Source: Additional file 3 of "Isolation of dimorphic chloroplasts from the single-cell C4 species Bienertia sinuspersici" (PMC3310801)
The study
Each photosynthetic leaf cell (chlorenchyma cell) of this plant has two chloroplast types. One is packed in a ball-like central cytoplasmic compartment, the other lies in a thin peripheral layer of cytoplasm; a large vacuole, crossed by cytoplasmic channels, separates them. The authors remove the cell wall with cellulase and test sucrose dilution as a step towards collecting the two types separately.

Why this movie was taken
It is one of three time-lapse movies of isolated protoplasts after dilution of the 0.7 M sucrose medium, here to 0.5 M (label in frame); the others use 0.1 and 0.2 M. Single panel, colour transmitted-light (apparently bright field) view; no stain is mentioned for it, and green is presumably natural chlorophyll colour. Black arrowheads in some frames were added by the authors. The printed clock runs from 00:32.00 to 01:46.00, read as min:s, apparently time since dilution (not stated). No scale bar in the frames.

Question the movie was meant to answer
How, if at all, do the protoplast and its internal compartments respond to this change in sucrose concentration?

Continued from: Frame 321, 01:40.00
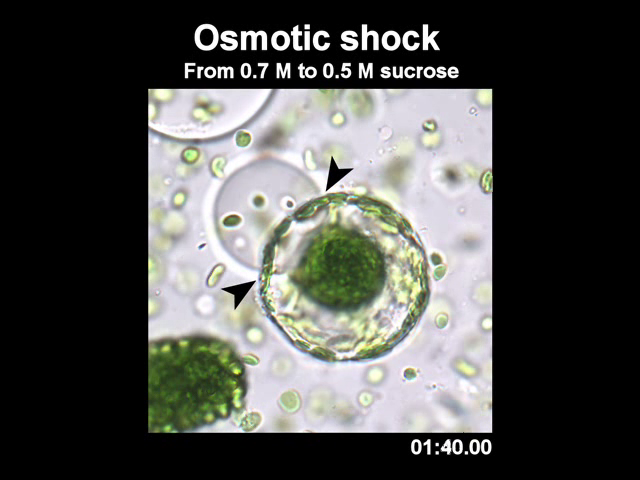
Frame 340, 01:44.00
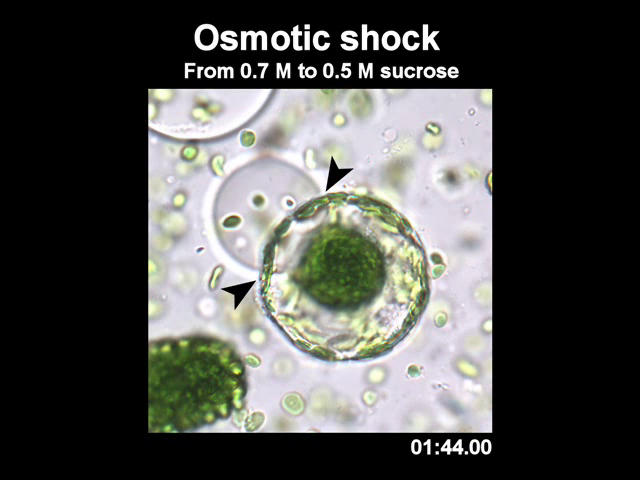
The protoplast approaches a steady state: over four seconds the dome's edge moves by less than 1% of the cell's radius, and the cell body changes no more than error. The approach is gradual. Since 82 s the edge has still crept out by 5-6% of the cell's radius, adding nearly 3% of the cell's volume, while the cell body lost about 2%. The pressure driving inflation has probably been largely spent, though limited membrane supply would look the same; a neck closed since 82 s would not fit the creep.

Both chloroplasts overlapping the dome, and the small body beside the cell, hold almost still while several free chloroplasts drift by up to about 5% of the cell's radius. This differs from the independent motion noted at 100 s and fits shelter from the medium's flow, against the dome or within it. They also look darker than most free chloroplasts; refraction by the dome, immersion in its fluid or a different depth could cause that.

The peripheral chloroplasts remain aligned and the central ball compact. In this cell, dilution to 0.5 M has therefore produced a local bulge without separating the two chloroplast populations.

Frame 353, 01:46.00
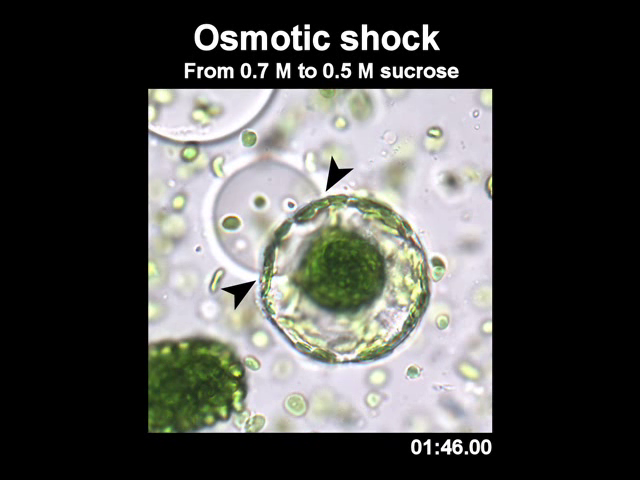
The protoplast ends the recording close to a steady state. Cell, dome and neighbouring bodies shift together by 2-3% of the cell's radius, and once that is allowed for, the dome's edge and the cell's diameter are unchanged within error. The two chloroplasts overlapping the dome and the small body beside the cell share that shift, whereas free chloroplasts also move in other directions. The sharper one also turns to a rounder profile, so it is not firmly stuck to a membrane, but whether it lies inside or outside the dome remains unresolved.

This one cell's visible response was therefore a local, probably membrane-bounded outflow that was fastest in its first seconds, ran steadily to about 70 s and then faded to a creep, rather than general swelling or lysis. The cell body ends about 6% narrower than at 40 s, a loss of about a sixth of its volume, while the dome holds about a fifth, so most of the dome's fluid could have come from the cell. The peripheral chloroplasts still line the cortex. The central ball is still compact but sits about an eighth of a cell radius nearer the dome than at the start. Dilution to 0.5 M appears too mild, over this period, to release either population. Which membrane bounds the dome, and whether osmotic balance or membrane supply slowed its growth, remain open.

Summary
This *Bienertia* protoplast houses both halves of a single-cell C4 pathway: chloroplasts packed in a central ball and others lining the cortex, separated by vacuole. Without a wall, it meets osmotic water entry with membrane and cytoskeleton alone. From 32 to 40 s the cell is round and steady. A fringe appears at one patch of cortex at 42 s and becomes a clear dome by 44 s. The dome reaches about half a cell radius by 54 s and grows steadily to about 70 s (two-thirds of a radius). It then slows, and from 82 to 106 s only creeps, ending near 0.8 of a radius. Its persistently sharp edge suggests an enclosing membrane, either plasma membrane or tonoplast.

The cell body narrows by about 6%, roughly 4% of it between 40 and 54 s. By rough geometry it loses about 16% of its volume while the dome comes to hold about 20%, so most of the dome's fluid could have come from the cell and net swelling was only about 3-4%. Both chloroplast populations stay in their compartments.

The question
The movie answers it partly. At 0.5 M this protoplast responds with one local outflow, not general swelling or lysis. It is intact at 32 s, bears a dome at 54 s and 72 s, and still holds it at 88 s and 106 s. In these same frames the peripheral chloroplasts line the cortex and the central ball stays compact, so this dilution separates neither population here. The study's stronger dilutions look quite different: at 0.2 M the cortex opens between 20 and 22 s and the ball is outside by about 30 s; at 0.1 M the cell visibly swells and the ball is out by about 14 s on the printed clock.

The first 32 s, when much swelling may have occurred, are missing, and only one cell is followed at each concentration. The movie cannot show which membrane bounds the dome, whether the plasma membrane tore, or what slowed growth. Nor can it show which dilution works best for isolation.

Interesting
1. The central ball moves toward the dome by about an eighth of a cell radius: about 6% of the radius between 42 and 46 s, as the dome appears, then slowly from about 54 s. Outflow or cytoplasmic strands may pull it. Confidence in the shift is good, but its cause is open, since slight rolling could contribute; 3D imaging with actin or microtubule disruption would test it.

2. The cortex passes fluid but retains chloroplasts. The dome's clear volume, about a fifth of the cell, is more than the thin peripheral cytosol could easily supply, which leans toward vacuole herniating inside tonoplast; a plasma-membrane bleb filled by water drawn from the vacuole is not excluded. Actin tethering of the chloroplasts is plausible, but a tonoplast-bounded dome might exclude them anyway. Plasma-membrane and tonoplast markers would identify the dome; latrunculin would test tethering.

3. The cortex on the flank beside the dome flattens by 54 s, as the cell body narrows, and from about 72 s small beads appear outside the chloroplast layer near the dome's base. The outflow may leave the cell body slack, acting as a safety valve. Confidence is low, because focus also changed. Tension-sensitive membrane dyes or micropipette aspiration before and after the bulge would test this.

